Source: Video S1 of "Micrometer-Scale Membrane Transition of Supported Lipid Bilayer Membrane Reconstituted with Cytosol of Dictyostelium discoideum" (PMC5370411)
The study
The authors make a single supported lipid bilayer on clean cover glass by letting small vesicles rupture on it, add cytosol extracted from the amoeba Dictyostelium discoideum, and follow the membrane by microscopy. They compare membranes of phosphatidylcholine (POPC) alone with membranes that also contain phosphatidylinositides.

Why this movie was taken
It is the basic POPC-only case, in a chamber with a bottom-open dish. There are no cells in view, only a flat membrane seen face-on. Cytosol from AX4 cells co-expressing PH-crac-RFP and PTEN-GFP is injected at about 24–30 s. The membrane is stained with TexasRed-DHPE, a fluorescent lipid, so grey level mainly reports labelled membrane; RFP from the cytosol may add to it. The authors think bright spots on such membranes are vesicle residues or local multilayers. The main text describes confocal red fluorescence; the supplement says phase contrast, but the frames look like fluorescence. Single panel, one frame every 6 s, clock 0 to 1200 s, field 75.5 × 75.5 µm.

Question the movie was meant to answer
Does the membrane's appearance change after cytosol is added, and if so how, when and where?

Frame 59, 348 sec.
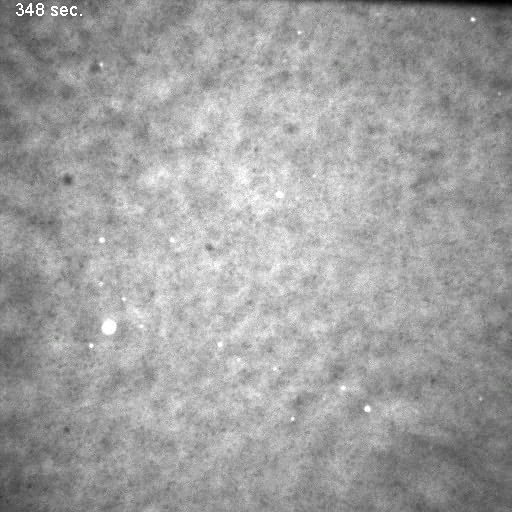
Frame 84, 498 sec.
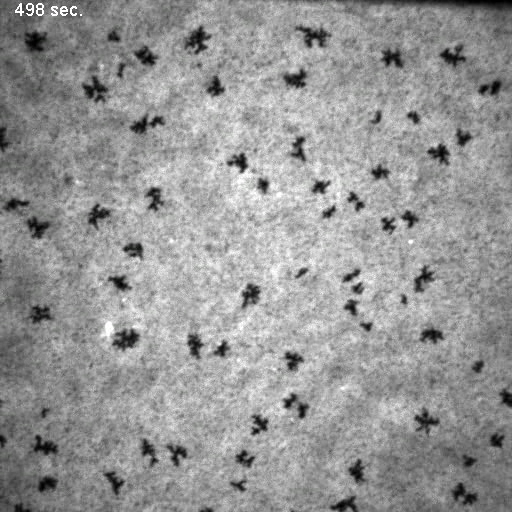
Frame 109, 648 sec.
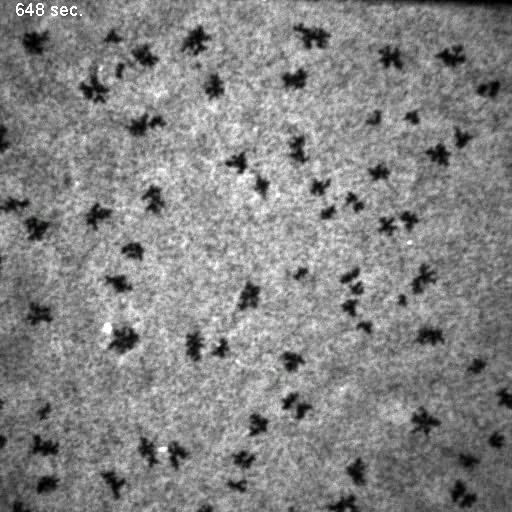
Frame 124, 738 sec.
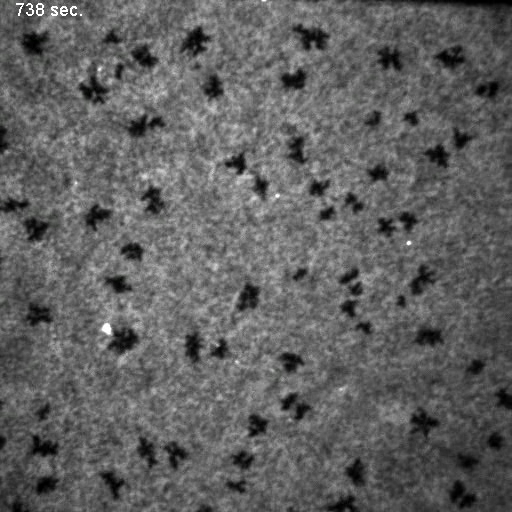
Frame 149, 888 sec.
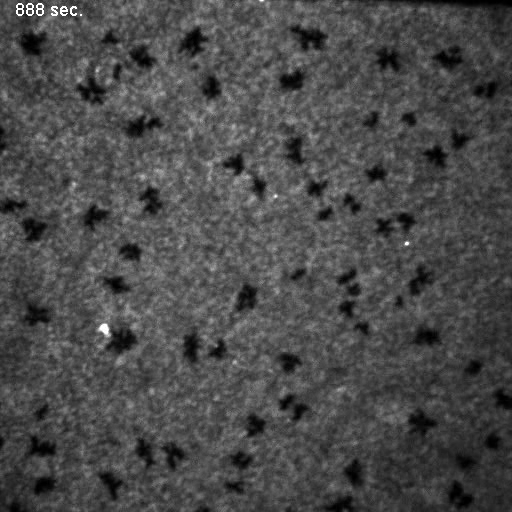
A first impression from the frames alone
At least one dye-poor patch opens at a long-lived bright punctum, which may remain as a bright dot inside it. Seen: a fixed punctum sits at this spot at 270, 306, 342, 348, 372 and 408 s. At 444 s a small dark opening touches it. The opening becomes a star with a bright dot near its centre from about 582 s to the end. Note 7 says opening sites look no different from their surroundings, and this case disagrees. Inference: an anchored vesicle, multilayer or protein clump could pin or stress the bilayer and start a rupture, or supply the inner pinning point from which arms radiate. Other puncta of the same age open nothing nearby, so a punctum is neither sufficient nor shown to be generally necessary. The dot is not clear in every frame between 480 and 546 s, so its identity with the old punctum is probable, not proven.

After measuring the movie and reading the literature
One membrane hole opened beside an old speck
One of 70 timed holes that appeared in a flat artificial membrane after cytosol was added began less than a micrometre from a bright speck already there before the cytosol, but across the whole field holes start at specks no more often than chance, so no causal link is shown.

What cannot be shown comes first. Whether a speck causes a hole needs residues added or removed, or repeat movies with dated births. Neither exists: the only other movie forms no holes of this size. This is one field and one pair.

The pair is real. Of 70 openings that I could date, one began 4.8 pixels (0.7 um) from a bright speck. The hole is absent at 438 s, present at 444 s and nearly black by 462 s. A peak is found at the speck's predicted place in all 196 frames after injection, clearly so at 480-546 s, where the first reader was unsure. Late in the movie the membrane is grainy and single frames are marginal; there, identity rests on continuity. A bright spot was at the same place before cytosol, once the small shift at injection is allowed for. A clump brought in by cytosol is therefore unlikely to be its origin. That it is a lipid residue is the authors' reading of such spots, not tested here.

One detail needs correcting. The speck is not near the star's centre. It lies just outside the dark edge, in a notch, so it is not the hub of the arms. Nor does the notch show pinning: 32 of 63 patches keep bright membrane that close to their birth point.

The causal reading finds no support in the population. Six of 70 births lie within 6 pixels of a punctum seen near 200 s, with 4.0 expected; one lies that close to the 13 present just before opening, with 0.4 expected. Twelve of those 13 open nothing within 13 pixels. At least one such neighbour arises by chance 23% of the time. The test would detect about four extra contacts at late puncta or six at early ones, but not one or two, so a rare effect remains possible.

Evidence the other way: births are closer in the median to early puncta than chance (p 0.002-0.01), and one null gives p=0.049 for contact within 8 pixels. This weakens against pre-injection puncta and reverses for late ones, and many tests were run.

The source paper describes pores and residues without relating their positions. The nearest opened work, PMC5102442, proposes rupture at pinned points in double bilayers. Only the single tracked pair and the null count are new. Most likely the speck is a bystander.

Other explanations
(a) The residue nucleated this one opening: about 20%. For: 0.7 um apart, and low power for a rare effect. Against: 1 of 13 late puncta; 23% by chance; the birth is to one side. One event cannot decide.
(b) A cytosolic protein clump seeded it: under 5%. Against: a spot was there before injection. Protein may have bound to it later; one channel cannot tell.
(c) The dot is the inner pinning point from which arms radiate: under 5%. Against: it lies just outside the dark edge, and the opening starts and stays centred to one side.
(d) Artefact or a different, later object: about 3%. For: late single frames are marginal against grain. Against: 196 of 196 frames, moving with the field at injection and through about 5 px of late drift.
(e) Separate, not exclusive: sites of residues that detached at 240-270 s are weak spots, about 10-15%. For: the lower median distance. Against: contact 11 of 112 lost puncta and 1 of 13 kept; excess spread over 5-20 px, not significant bin by bin.

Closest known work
PMC5370411 (opened): source; same pores and residues, no spatial relation examined.
PMC5102442 (opened at passages), nearest: in simulated double bilayers ruptures start at pinned points, and experiments show lipid threads left at pinned regions. Same: branched ruptures and the idea that a fixed point can start one. Differs: distal sheet of a spreading double bilayer with calcium pinning, not a cytosol-treated single bilayer, and no pre-existing bright spot.
PMC8219408 (not opened; abstract): peptide-induced fractal ruptures of the upper leaflet; no residue link in the abstract.
No hit in six searches (18-20, 25-27) measured residue against opening position. What is left as new: one dated, tracked pair, plus a null result on contact for 70 openings in one field.

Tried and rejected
First birth detector dated 10 patches to frame 60 from standing dark texture; replaced by a baseline-subtracted one with persistence.
Enrichment at five windows, up to three thresholds, three nulls: only the median distance to early puncta (192-246 s), and one local-null count within 8 px (p=0.049), fall below 0.05; weak in the pre-injection set, reversed late. Not relied on.
Birth sites are about 1-2% darker than random from 192 s on (z about -2 to -2.8), with faint haze at a few sites. Edge shading may contribute; not pursued.
Withdrawn: '2 of 10 late puncta swallowed by patches' came from baseline subtraction. On an absolute mask the target dot is 1 px outside, and the other, at (345,90), is 20 px from any patch.
The notch as evidence of pinning: dropped, since 32 of 63 patches keep bright membrane at that radius.

